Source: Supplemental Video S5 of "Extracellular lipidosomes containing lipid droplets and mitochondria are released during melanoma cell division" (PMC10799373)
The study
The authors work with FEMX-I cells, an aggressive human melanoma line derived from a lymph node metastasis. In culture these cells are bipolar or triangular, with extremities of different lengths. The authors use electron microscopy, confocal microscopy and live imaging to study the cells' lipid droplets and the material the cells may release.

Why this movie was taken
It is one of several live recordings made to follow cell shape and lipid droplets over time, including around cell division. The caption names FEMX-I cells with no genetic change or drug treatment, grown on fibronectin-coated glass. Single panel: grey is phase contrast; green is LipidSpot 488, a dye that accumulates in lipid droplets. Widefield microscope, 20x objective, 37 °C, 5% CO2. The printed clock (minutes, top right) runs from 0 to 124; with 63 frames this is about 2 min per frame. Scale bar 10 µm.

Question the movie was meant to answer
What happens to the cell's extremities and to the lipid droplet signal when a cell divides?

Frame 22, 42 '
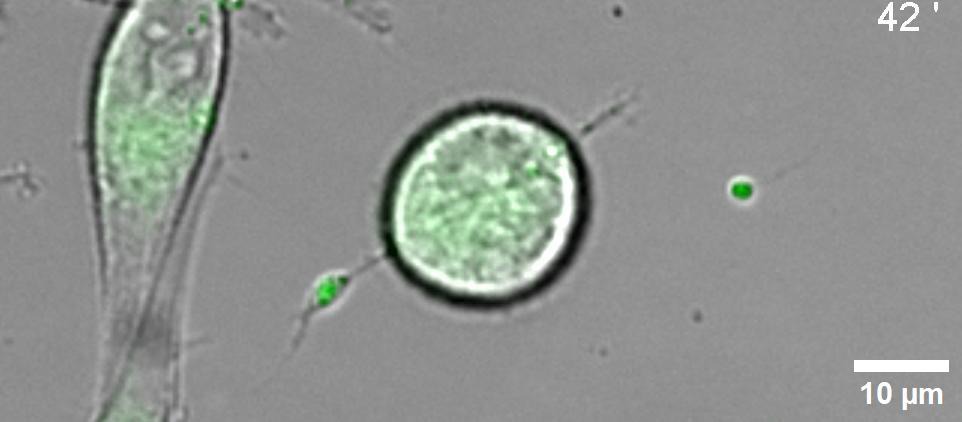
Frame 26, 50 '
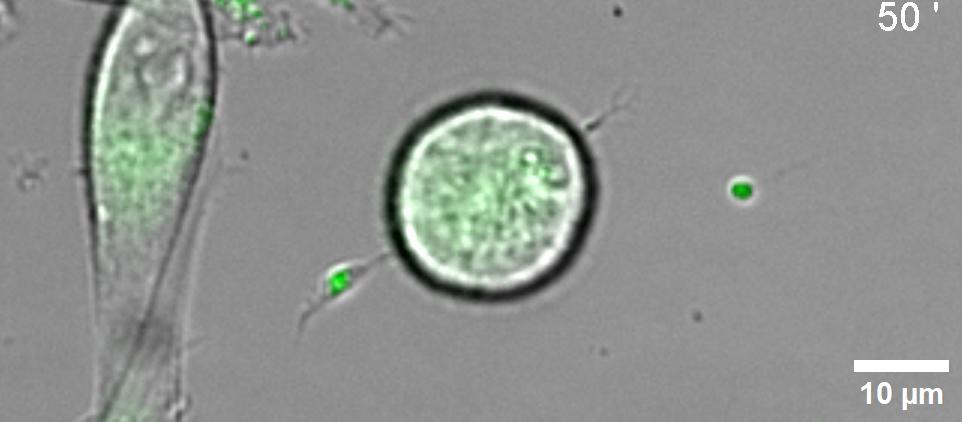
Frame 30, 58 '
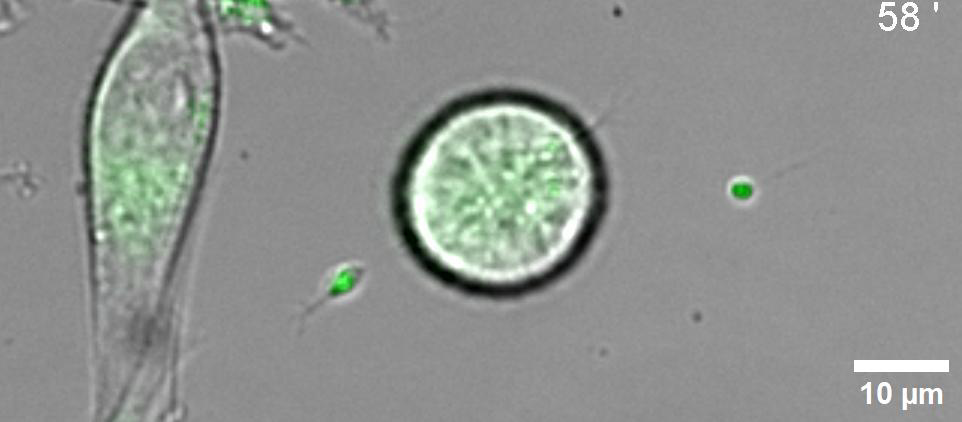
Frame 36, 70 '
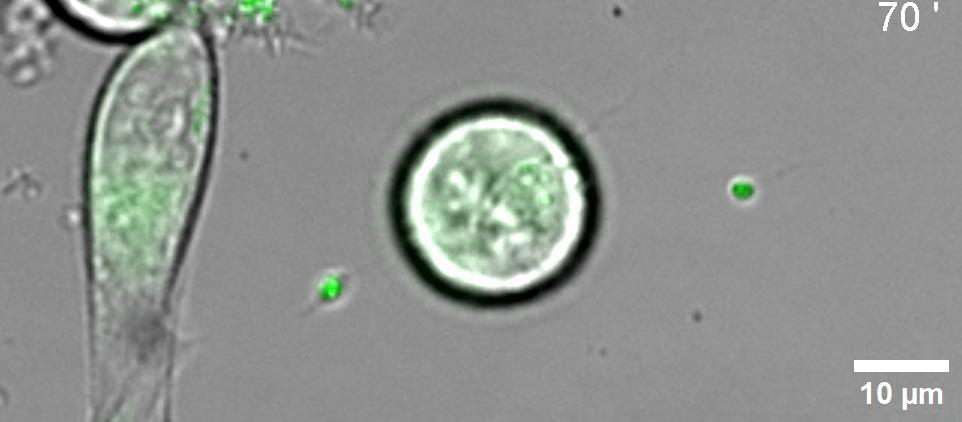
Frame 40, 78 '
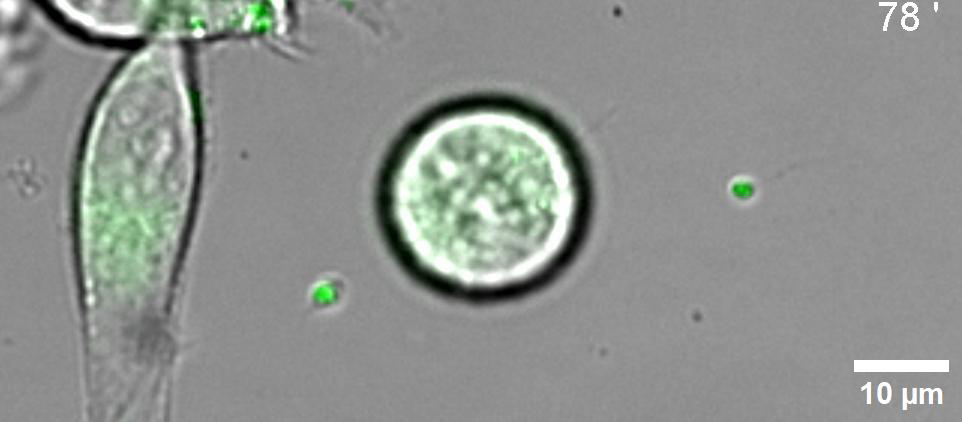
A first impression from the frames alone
A lipid-loaded extremity is detached and left as an extracellular body before anaphase. Seen: droplet signal along the longer tether collects into a swelling by about 32-34 min. The neck to the body fades abruptly at 56-58 min, and the LipidSpot-positive fragment stays outside both daughters to 124 min. Chromosome bands part only at 94-98 min, so the loss belongs to rounding and prometaphase, not cytokinesis. Known: rounding cells leave thin retraction fibres, but these are not normally large droplet-bearing pieces of cytoplasm. Inference: mitotic rounding may release large organelle-bearing extracellular bodies, formed by neck thinning rather than by budding from the surface. The fragment may carry other organelles as well as droplets.

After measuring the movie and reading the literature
Dividing melanoma cell leaves a fatty fragment behind
As this one melanoma cell rounds up to divide, one of its two fat-droplet-filled tips is pulled back in while the other is left on the dish as a small bead about 35-40 minutes before the chromosomes separate, which is what the source paper itself reports.

What could not be tested comes first: the movie has no membrane or cytosolic marker and no perturbation, so closure of the fragment, anchoring and the force that separates it are all inferred.

A melanoma cell preparing to divide must pull in its long arms. Here, in one cell, one droplet-filled tip is taken back by 36 min and the other is not. Its dye-positive region shortens from about 10 to 4 µm between 22 and 34 min and becomes a bead on a neck. Neck contrast falls from 44 to 5 between 54 and 58 min. The bead stays outside both daughters to 124 min. Chromosomes separate only at about 94-98 min, so the first reader's timing is right.

At neck loss the body makes its largest step away from the bead of 38 measured steps, and the bead then steps back the other way. But steps nearly as large occur earlier with the neck intact, and the gap later closes again. Breakage under tension is therefore plausible, not shown. A faint line can be seen by eye for some frames, but a line test cannot separate it from background. Early brightening is not accumulation, because an isolated body brightens too.

Among native divisions opened, one of three loses a bead: this one. In S3 and S4 similar beads are pulled back. In S11 a CD133-deficient cell leaves a droplet-free body before cleavage. Migrating cells in S6 and S7 also leave droplet-bearing bodies. Release is neither inevitable in mitosis nor confined to it. The authors chose these movies, so no rate follows.

The source paper reports the biological claim. Its title says such 'extracellular lipidosomes' are released during melanoma cell division. Fig. 4B shows this same cell with an arrowhead on the fragment. Fig. 3 shows tethered and free bodies by electron microscopy, and Fig. 8 shows mitochondria beside droplets in such bodies. The Discussion places release in the initial stage of division, through failed retraction and unlike blebbing. A 2025 review repeats this and proposes adhesion plus retraction force; oncogenic Ras is known to sever mitotic retraction fibres.

The first reader, without the title, rediscovered the paper's main result. What is left is a neck-loss time in one cell. A membrane label, bleaching of cytosolic GFP and a contractility inhibitor, scored over many divisions, would be the next tests.

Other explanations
1. Still connected by a sub-resolution tube. For: faint line by eye. Against: no return in 66 min. The line test cannot decide. About 0.1.
2. Focus change hides the neck. Against: the fragment stays sharp and equally bright over frames 28-31. About 0.02.
3. Pre-existing debris. Against: continuous with the extremity from frame 1. Under 0.01.
4. Blebbing, apoptosis or midbody release. Against: no surface bud, the cell completes division, neck loss precedes anaphase. About 0.01.
5. Passive thinning or active scission instead of breakage under tension. Not excluded: movements are only supportive. About 0.4.
6. Migrasome-like swelling on a fibre. Similar geometry, but here a whole droplet-filled tip is left by a rounding cell; largely a matter of naming.
7. Not specific to mitosis. True: S6 and S7 show release by migrating cells; the paper calls that route rare. The first reader listed 'equally frequent release by matched cells that do not divide' as refuting; these selected movies cannot measure frequency.

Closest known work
Nearest: PMC10799373 (source, opened). Same cell, event and interpretation, including release at mitotic entry, mitochondrial cargo and a route unlike blebbing. Left as new: only a measured neck-loss time and movements in one cell.
PMC11776279 (opened in passages, 2025 review): repeats it as large 'prominosomes' shed by incomplete retraction at mitotic rounding, and proposes persistent adhesion plus retraction force.
PMC7614879 (opened in passages): oncogenic Ras severs mitotic retraction fibres, and ROCK inhibition prevents it; same mechanical idea, thin fibres, no droplet-bearing body in the passages read.
PMC9950420 (abstract only): tension-driven swellings on retraction fibres mature into migrasomes; similar geometry, migrating cells.

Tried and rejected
Rising green as accumulation: rejected, an isolated body brightens likewise. Strong recoil claim of the first draft: weakened, since steps of 7-9 px also occur at frames 19-20 and the separation later closes again. Residual thread: the line test finds the neck clearly at frames 24-28 (20-29) but cannot tell a thread from background after frame 30. First box for the isolated body missed it (corrected). Drift from two small specks failed. Body segmentation failed before frame 13 and again at frame 55; the fragment track is unusable from frame 54 on because it merges with the daughter or loses the body reference. A possible second release from the lower process in S4: rejected, that bead moves back to the body by frames 37-39. In S3 and S4 only tiny specks remain on old fibre tracks.

